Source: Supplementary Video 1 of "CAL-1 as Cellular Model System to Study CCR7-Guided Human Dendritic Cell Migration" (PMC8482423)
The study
The authors test whether the human CAL-1 line, established from a patient with a blastic plasmacytoid dendritic cell neoplasm, can serve as a model for human dendritic cell signalling and responses to chemokines. Cells are cultured for 3 days with GM-CSF (then called GM/CAL-1) and matured overnight with the TLR7/8 agonist Resiquimod (R848).

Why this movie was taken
To try out a fluorescent reporter in these cells. The line stably expresses PH-Akt-GFP (green), the PH domain of Akt fused to EGFP, a biosensor that binds the membrane lipid PIP3. A matured GM/CAL-1 cell is embedded in a 3D collagen I gel in a chemotaxis chamber with a gradient of the chemokine CCL19, a CCR7 ligand. The methods say chemokine was put in the right-hand reservoir; the orientation of this view is not stated. Single panel, live laser scanning confocal, maximal projections, 63x oil objective, 1 min intervals, duration 32 min (32 frames). No clock is printed. Scale bar 10 µm.

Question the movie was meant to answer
How do the cell's shape and position, and the distribution of the reporter within it, behave over time in the CCL19 gradient?

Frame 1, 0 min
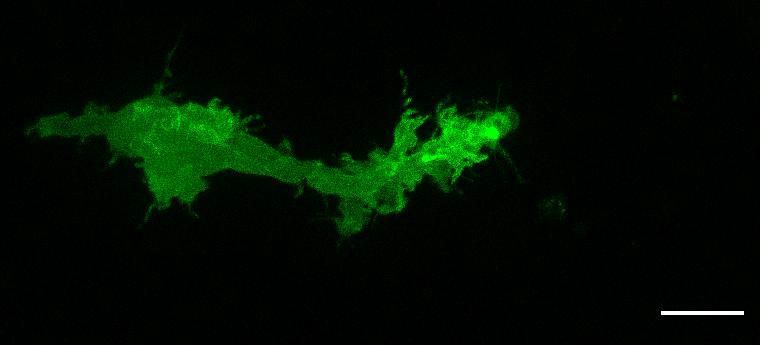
A matured dendritic-like cell sits in a collagen mesh, already stretched and polarised before we can say which way it will travel. Dendritic cells that have sensed a TLR ligand normally upregulate CCR7, which lets them follow CCL19 toward lymph nodes. CCR7 is a Gi-coupled receptor that can activate PI3K, which makes PIP3 in the plasma membrane. PIP3 recruits PH-domain proteins such as Akt, and in many migrating cells it favours Rac-driven actin protrusion. PH-Akt-GFP is cytosolic at rest and gathers where PIP3 is made, so the movie asks whether PIP3 marks a particular end of the cell and whether the cell moves that way.

Here the cell spans roughly 60 µm, with a bulky body, which probably holds the nucleus, joined by a narrower neck to a ruffled, branching arm. Thin filopodia-like extensions project from both regions. The reporter fills the whole cell but is strongest in the arm, with two intense patches, one near its tip, suggesting local PIP3 in an active protrusion. Folded or stacked membrane in a maximal projection could also brighten these sites. A single frame cannot show that the arm leads, and the gradient's direction in this view is not stated.

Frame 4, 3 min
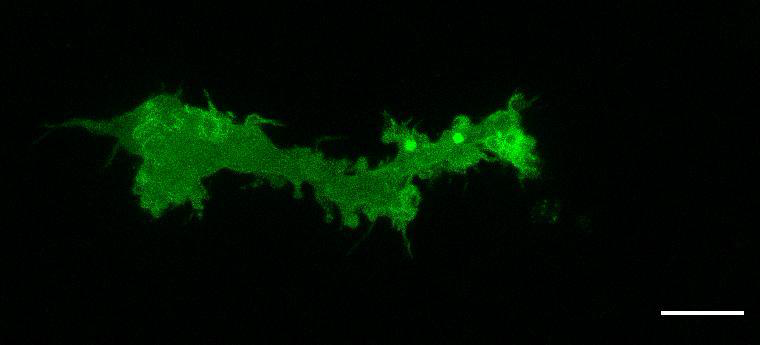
The cell is rebuilding the membrane of its arm faster than it is moving. The arm's tip gains only about 2–3 µm and the body stays almost in place, while the process on the far side of the body thins to a tapered strand, which would fit early tail retraction.

PH-Akt-GFP stays concentrated in the arm but reorganises every minute: a streak about 10 µm long along the arm gives way to rings 2–3 µm across, then to two compact spots behind a diffusely bright tip. PIP3 is therefore probably made and lost in short-lived patches rather than as one fixed cap. In other cells, PIP3-rich ruffles fold into cups that close as macropinosomes, so the rings may be such cups. Dendritic cells matured in culture with TLR ligands usually suppress macropinocytosis strongly [PMC4311620], so that reading needs good evidence here. I cannot follow one structure from streak to ring to spot, and membrane folded in projection remains an alternative. The tip's small gain weakly supports the arm as the front.

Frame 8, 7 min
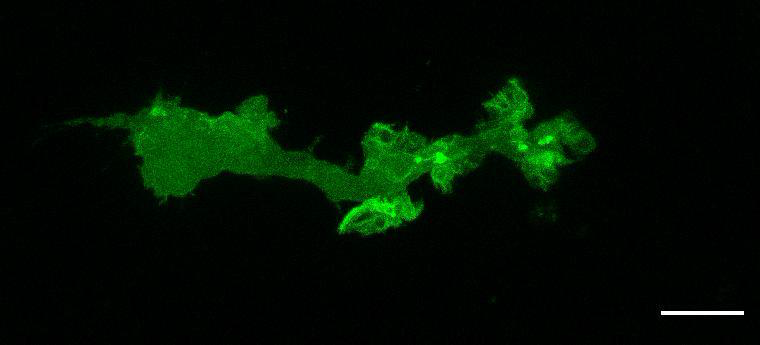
The cell is now extending its arm while the body stays nearly anchored, so it lengthens rather than migrates. The tip gains about 7 µm in 4 min and splits into two ruffled lobes, while the rear strand stays out. This strengthens the case for the arm as the front.

Protrusion is also becoming more polarised: the body and neck lose many of their small ruffles and filopodia and become smoother, while broad sheets unfold along the arm. One at its base is about 10 µm long, with PH-Akt-GFP bright along its edge and folds. PIP3 probably supports Rac-driven actin assembly in several competing sheets, although folded membrane would also brighten them.

The intense spots inside the arm become rods a few µm long by 6 min and are compact again at 7 min. These solid, elongated shapes fit closing macropinosomes less well than I suggested; membrane folds, perhaps pressed against unlabelled collagen fibres, or tubular compartments are alternatives.

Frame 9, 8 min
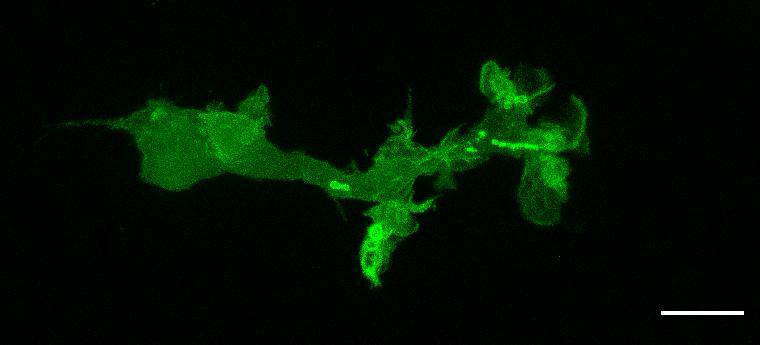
The cell spends this minute reshaping its competing protrusions without advancing. The sheet at the arm's base swings out and extends about 6 µm sideways into the gel, while the tip spreads into curved lobes, one reaching about 4 µm further to the side, with no forward gain. The lobe opposite the basal sheet shrinks to a spiky ruffle with a filopodium. Body and rear strand hold, so the arm is probably exploring the collagen mesh while the rear stays anchored.

The basal sheet's open folds are now a row of PH-Akt-GFP-rimmed rings 1–2 µm across. This revives the macropinocytic cup idea for that lobe: PIP3-rich ruffles may be curling and closing, although rolled membrane in projection could look the same.

A straight rod about 8 µm long now lies in the distal arm, and a short one in the neck. Such straightness better suits membrane folded along a collagen fibre, or a tubule, than a vesicle. I cannot trace either rod to earlier spots.

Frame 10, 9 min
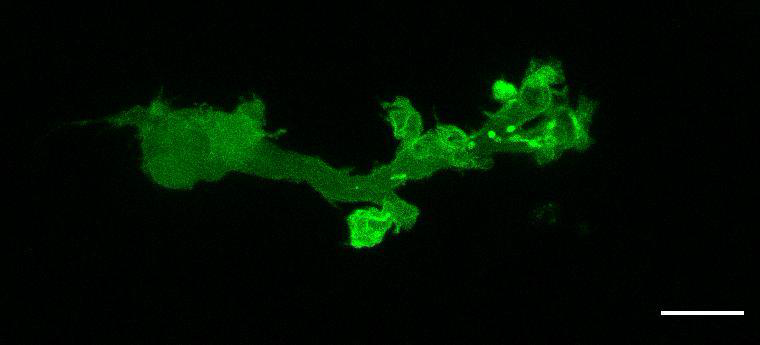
The cell is now withdrawing some exploratory sheets while growing others, so the arm is still sampling the gel rather than committing to one path. The broad side lobe near the tip collapses by about 7 µm within the minute and leaves no visible membrane where it stood. The basal sheet draws back about 5 µm into a compact ruffle bright with PH-Akt-GFP. Opposite it, the spiky remnant reopens as a folded sheet, so its shrinkage was not final. The tip gains only about 1 µm; body and rear strand hold.

The basal row of rings has become a crumpled, net-like mass, so closure into macropinosomes is not shown. A rimmed, cup-like ruffle about 3 µm across now sits along the arm.

The straight rod has gone, replaced by round spots about 1 µm wide and a short streak nearby. A tubule may have fragmented or a fold rolled up; a lasting fold along a fixed fibre now seems less likely. The bright reporter in retracting sheets could reflect lingering PIP3 or compacted membrane, so brightness alone does not mark advance.

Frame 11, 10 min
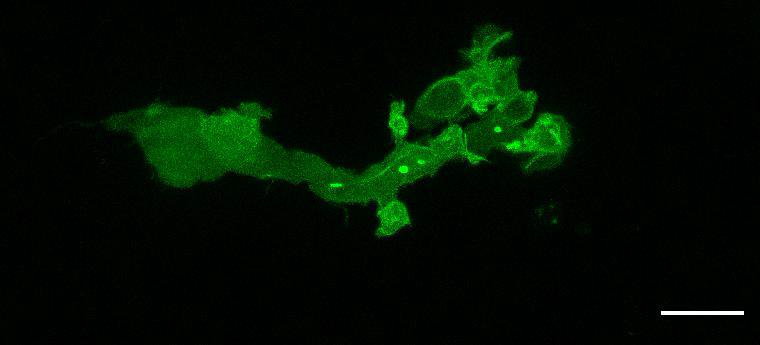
The cell is shifting its exploration sideways: the foremost lobe retracts about 3 µm while the neighbouring branch extends about 4 µm across the arm's axis. The body largely holds, so there is still no clear migration.

A rounded sheet about 6 µm across opens from this branch, with a smaller one beside it. Both have PH-Akt-GFP along the rim and a dim centre, as expected if PIP3 marks the edge of a thin sheet or the lip of a wide cup. Closure is not shown. The bright part of the basal ruffle has disappeared, leaving a dimmer stump, and the sheet opposite has narrowed. Bright reporter again did not predict a lasting protrusion.

A pair of compact spots and a short streak now lie 7–12 µm closer to the body than a similar pair and streak a minute ago. If they are the same structures, they may be endocytic compartments carried inward, probably along microtubules at a plausible dynein speed. Yet a spot also remains at the pair's starting site, and the pair's rear spot sits almost where the streak was. The spots may therefore have barely moved and only changed shape; one-minute sampling leaves both readings open.

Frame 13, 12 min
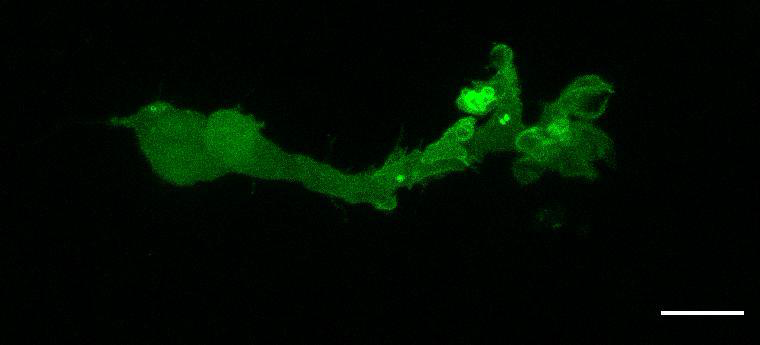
The cell is now shifting exploration back to the foremost lobe, which gains about 5 µm in 2 min by opening overlapping sheets, while the side branch narrows and withdraws about 2 µm. Near the neck, the basal stump retracts about 3 µm and the sheet opposite gives way to fine spikes. The rear shoulder also slims to a thin strand, but the body holds, so the front advances without the cell yet following.

The branch's rounded sheet shrinks, then by 12 min becomes an intense clump about 4 µm across with small PH-Akt-GFP rings. It may be crumpling membrane or a cluster of PIP3-rich cups closing; without a membrane control I cannot separate these. The advancing sheets are dimmer, so peak reporter again fails to mark the fastest extension.

The compact spots seen at 10 min move inward at most 1–2 µm, and a new pair appears distally, so my case for sustained dynein transport weakens.

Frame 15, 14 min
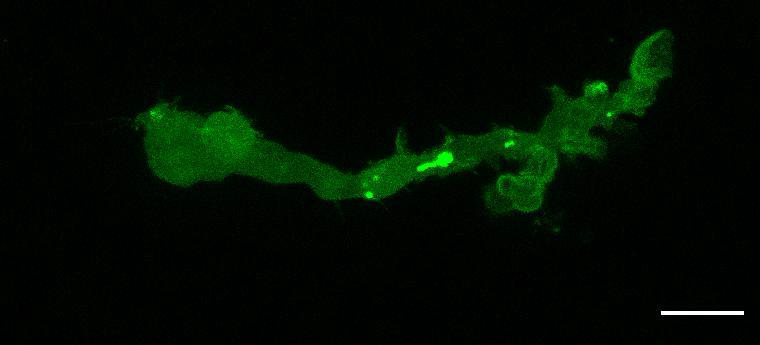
The cell now commits more strongly to the foremost lobe, dismantling its rival. The tip gains about 3 µm, then more than 4 µm, ending in a rounded sheet with a PH-Akt-GFP rim. The side branch collapses within the first minute, the sheets along the mid-arm are gone by 14 min, and a new folded lobe about 8 µm across appears near the arm's fork. The body's rear edge advances only about 1 µm as its strand shortens, so traction is barely reaching the rear.

The branch's intense clump condenses against the arm at 13 min; by 14 min it is gone, and a similarly bright streak 4–5 µm long lies inside the arm, about 10 µm nearer the body. This is probably the same material carried inward, as fused macropinosomes or collapsed membrane, though the one-minute gap hides the passage. Compact spots, if the same ones, move inward then partly outward, suggesting bidirectional transport or arm movement rather than steady dynein-driven travel.

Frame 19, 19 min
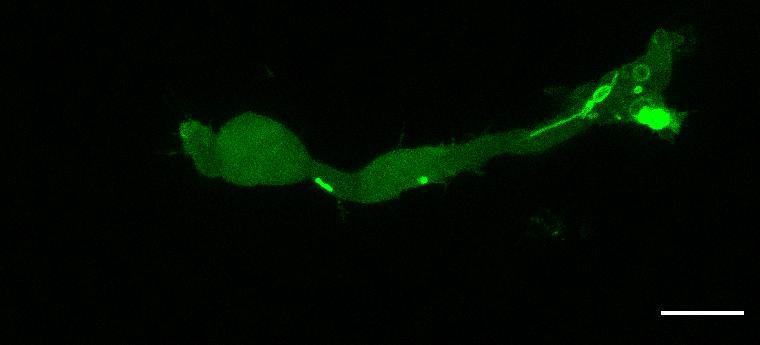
The cell's rear is now catching up while its front stalls. The foremost reach gains about 5 µm by 18 min but keeps only 2–3 µm of it, while the rear edge advances about 5 µm, mostly in the last minute. The two-lobed body rounds into one mass, leaving a small pinched tail behind. Rear actomyosin contraction probably squeezes cytoplasm, and perhaps the nucleus, forward, though release of rear adhesions could also contribute.

At the front, the lobe near the fork retracts, leaving the mid-arm smooth. A second distal branch opens a fan about 8 µm wide by 18 min, then collapses within a minute into an intense clump 4–5 µm across, so my 14 min claim of commitment was premature. Peak PH-Akt-GFP again accompanies collapse, through PIP3-rich cup closure or crowded membrane.

The tail also carries a small reporter patch, about 1.5 times as bright as the body, that persists through every minute of this interval and travels with the rear. The most durable patch is thus at the trailing end; crowded, folded tail membrane is a likelier cause than active PIP3-driven protrusion.

At 19 min, the arm's end holds rings about 2 µm wide and a thin line over 10 µm long threaded by an oval ring. These look like macropinosomes, one possibly tubulating, but a linear membrane fold remains possible.

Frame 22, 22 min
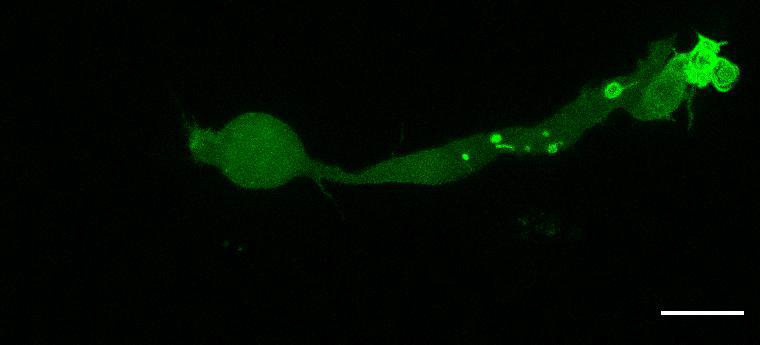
The cell is stretching again: its front advances about 5 µm, mostly in the last minute, while the rounded body hardly moves and the neck thins to a narrow bridge. The rear catch-up I described at 19 min therefore did not continue. The body may be held by adhesions or its bulky nucleus, while cytoplasm spreads along the arm.

By 20 min the collapsed clump's site carries an open fan about 6 µm across with PH-Akt-GFP-rich rims. A faint rimmed sheet about 4 µm wide also appears just ahead of the front with no visible stalk, fades by 21 min, and the front reaches its place at 22 min; probably part of the exploring edge lies outside the imaged depth. Meanwhile a curled ruffle appears on the farther branch, then a crumpled cluster with a rounded lobe at the new tip. Intense reporter thus accompanies advance here, as well as collapse.

The macropinocytosis case strengthens. Rings about 2 µm wide crowd behind the fan; by 22 min one persists, probably shrunken, with a short tubule-like tail, and compact spots lie farther inward. Probably macropinosomes are closing, tubulating and condensing. Their reporter need not mean PIP3 alone, since Akt's PH domain also binds PI(3,4)P2.

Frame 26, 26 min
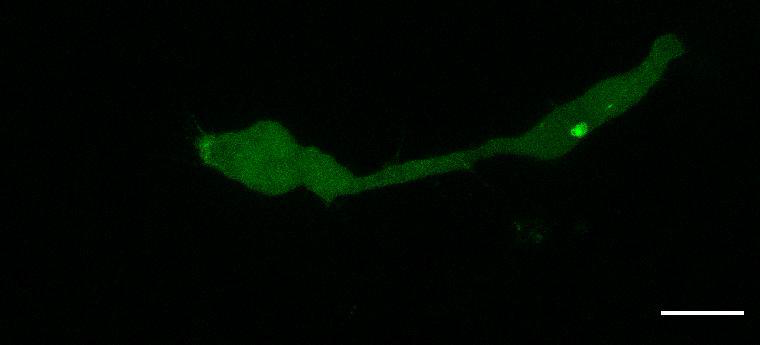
The cell has abandoned its newest front and is drawing its surface smooth, so the 22 min advance did not hold. The intense distal clump is gone within a minute and the furthest tip lies about 7 µm back, then holds as a rounded end. Membrane beside the arm appears as a striped sheet, then a ringed cluster, and vanishes by 26 min. It may be a fragment left behind or a ruffle on an unseen stalk; the stripes are probably one moving edge caught in successive optical slices.

PH-Akt-GFP becomes mostly diffuse, suggesting PI3K output has fallen as ruffling stops.

The ring draws out short tubules at both ends at 23 min, is a pointed oval at 24 min, then is lost; by 26 min one compact cluster dominates. This supports a tubulating, shrinking macropinosome, though I cannot trace the ring into that cluster.

The body shows a lobe swelling about 7 µm into the neck while the mid-arm thins. Rear contraction is probably pushing contents forward, but the rear edge advances only about 1 µm.

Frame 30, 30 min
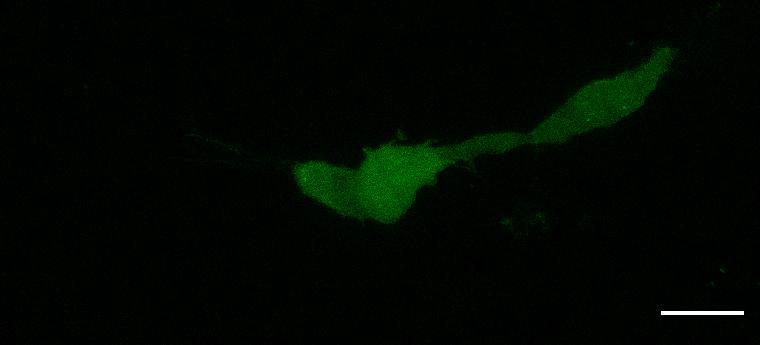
The cell finally hauls its body forward, turning the arm's earlier extension into real displacement. The rear edge advances about 11 µm, fastest between 27 and 29 min, while the tip holds or slips back about 1 µm, so the cell shortens. The tail pulls off fine strands over 10 µm long, probably retraction fibres still stuck to collagen. Rear actomyosin contraction and adhesion release probably drive this together.

Cytoplasm moves through the neck, which swells into a new forward lobe with small ruffles and spikes. From 28 min, a notch stays put while the body passes it, as if unlabelled collagen pinched the cell there; the nucleus may be squeezing through too.

PH-Akt-GFP stays diffuse, with no bright front and only a faint patch at the tail, so this body movement needs no visible PIP3 cap at the tip. The compact cluster shrinks to a ring about 1 µm wide, shifts about 3 µm toward the body and is lost by 30 min. This favours a vesicle shedding its reporter over a membrane fold, though it may have left the imaged depth.

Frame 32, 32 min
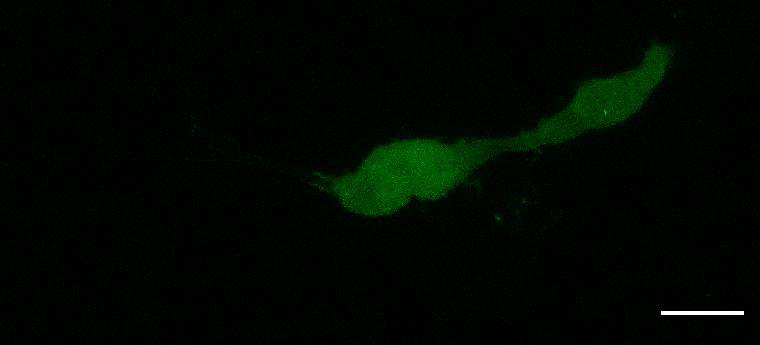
The cell keeps pulling its rear in while its front waits. The rear edge advances about 2–3 µm each minute, about 5 µm in all, slower than the 27–29 min surge, while the tip holds. Rear contraction is probably emptying the trailing lobe into the forward body, which rounds up and loses most of its small ruffles and spikes. The upper notch stays nearly in place as cytoplasm passes it and then becomes shallow, which still fits a confining collagen gap. The rear strands lengthen to about 17 µm with their far ends fixed, strengthening the retraction-fibre reading.

PH-Akt-GFP remains diffuse, so this hauling again needs no visible PIP3 cap. A small spot is visible in the arm at 31 and 32 min, but it lies 6–7 µm farther toward the tip than the ring did when last seen, near where a second, fainter spot stood beside that ring from 26 to 29 min. It is therefore more likely that second compartment, and the ring itself has not returned.

The movie thus ends with real displacement toward the arm, but without the gradient's orientation I cannot call it chemotaxis.

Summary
This mature dendritic-like cell moves in two loosely coupled stages: its front explores the collagen, then its rear is hauled up. From 0 to about 22 min, the arm opens and collapses competing sheets (8, 12 min) and extends, while the body shifts only about 6 µm, mostly in one step at 18–19 min, and the neck thins to a narrow bridge (22 min). PH-Akt-GFP marks sheet rims, rings and crumpled clumps that last only minutes, so PIP3 is probably made in short-lived ruffles and cups, although stacked membrane also brightens projections. Rings and compact spots behind the front at 22 min suggest macropinosomes. After 22 min the newest front is abandoned, ruffling stops and the reporter becomes mostly diffuse. From 26 to 32 min the body advances about 16 µm, leaving retraction strands, while the tip holds. Rear actomyosin contraction and adhesion release probably drive this. The cell stretches from about 60 to 68 µm (22 min), then shortens to about 45 µm; its projected area halves, mostly as the sheets vanish, and its tip ends roughly 20 µm from where it began.

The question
Partly. Shape and position are clear: the branched, ruffled cell of 0–12 min becomes long and thin at 22 min, then compact and smooth at 32 min, displaced toward its arm. The reporter's distribution is also clear: patches, rims and rings concentrate in the arm (8, 12, 22 min), then give way to nearly uniform signal (32 min). The area brighter than twice the cell's median falls from about 10% at 22 min to 1% at 26 min while the body's own signal barely changes, so bleaching does not explain it. Bright reporter accompanied both extension and collapse, so it did not reliably predict advance, and a small, lasting patch rode on the tail (14–19, 26 min). Its meaning as PIP3 is less secure without a membrane control. Chemotaxis is not shown: the gradient's orientation in this view is unstated, and this is one cell without a no-chemokine comparison.

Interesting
First, the body's main advance follows the loss of bright reporter patches. Protrusion and hauling may be separate phases, with PI3K activity needed mainly for the first. In mature dendritic cells CCR7 is proposed to use PI3K/Akt for survival, MAPK for chemotaxis and RhoA for speed [PMC7174648], and blocking myosin II slows them in collagen without disorienting them [PMC6474329]. I am moderately sure of the sequence, but not its cause; light damage could also stop ruffling. Test by inhibiting PI3K or ROCK at each phase, at lower light doses and in more cells.

Second, rings appear to form, tubulate and condense into spots (19–26 min), suggesting macropinosomes. In other cells macropinosomes lose PIP3 within minutes of closing [PMC2726762], which fits; but culture-matured dendritic cells usually suppress macropinocytosis [PMC4311620], so uptake here could reflect incomplete maturation or the tumour origin of the line. Confidence is moderate at best, as I could not trace single structures. Test with fluid-phase dextran, a membrane marker and a PI(3,4)P2 probe, imaged every few seconds.

Third, a notch stays in place as the body passes it from 28 min, suggesting a collagen gap, perhaps squeezing the nucleus. Confidence is low to moderate because neither is labelled. Test with collagen reflection and a nuclear dye, varying gel density.

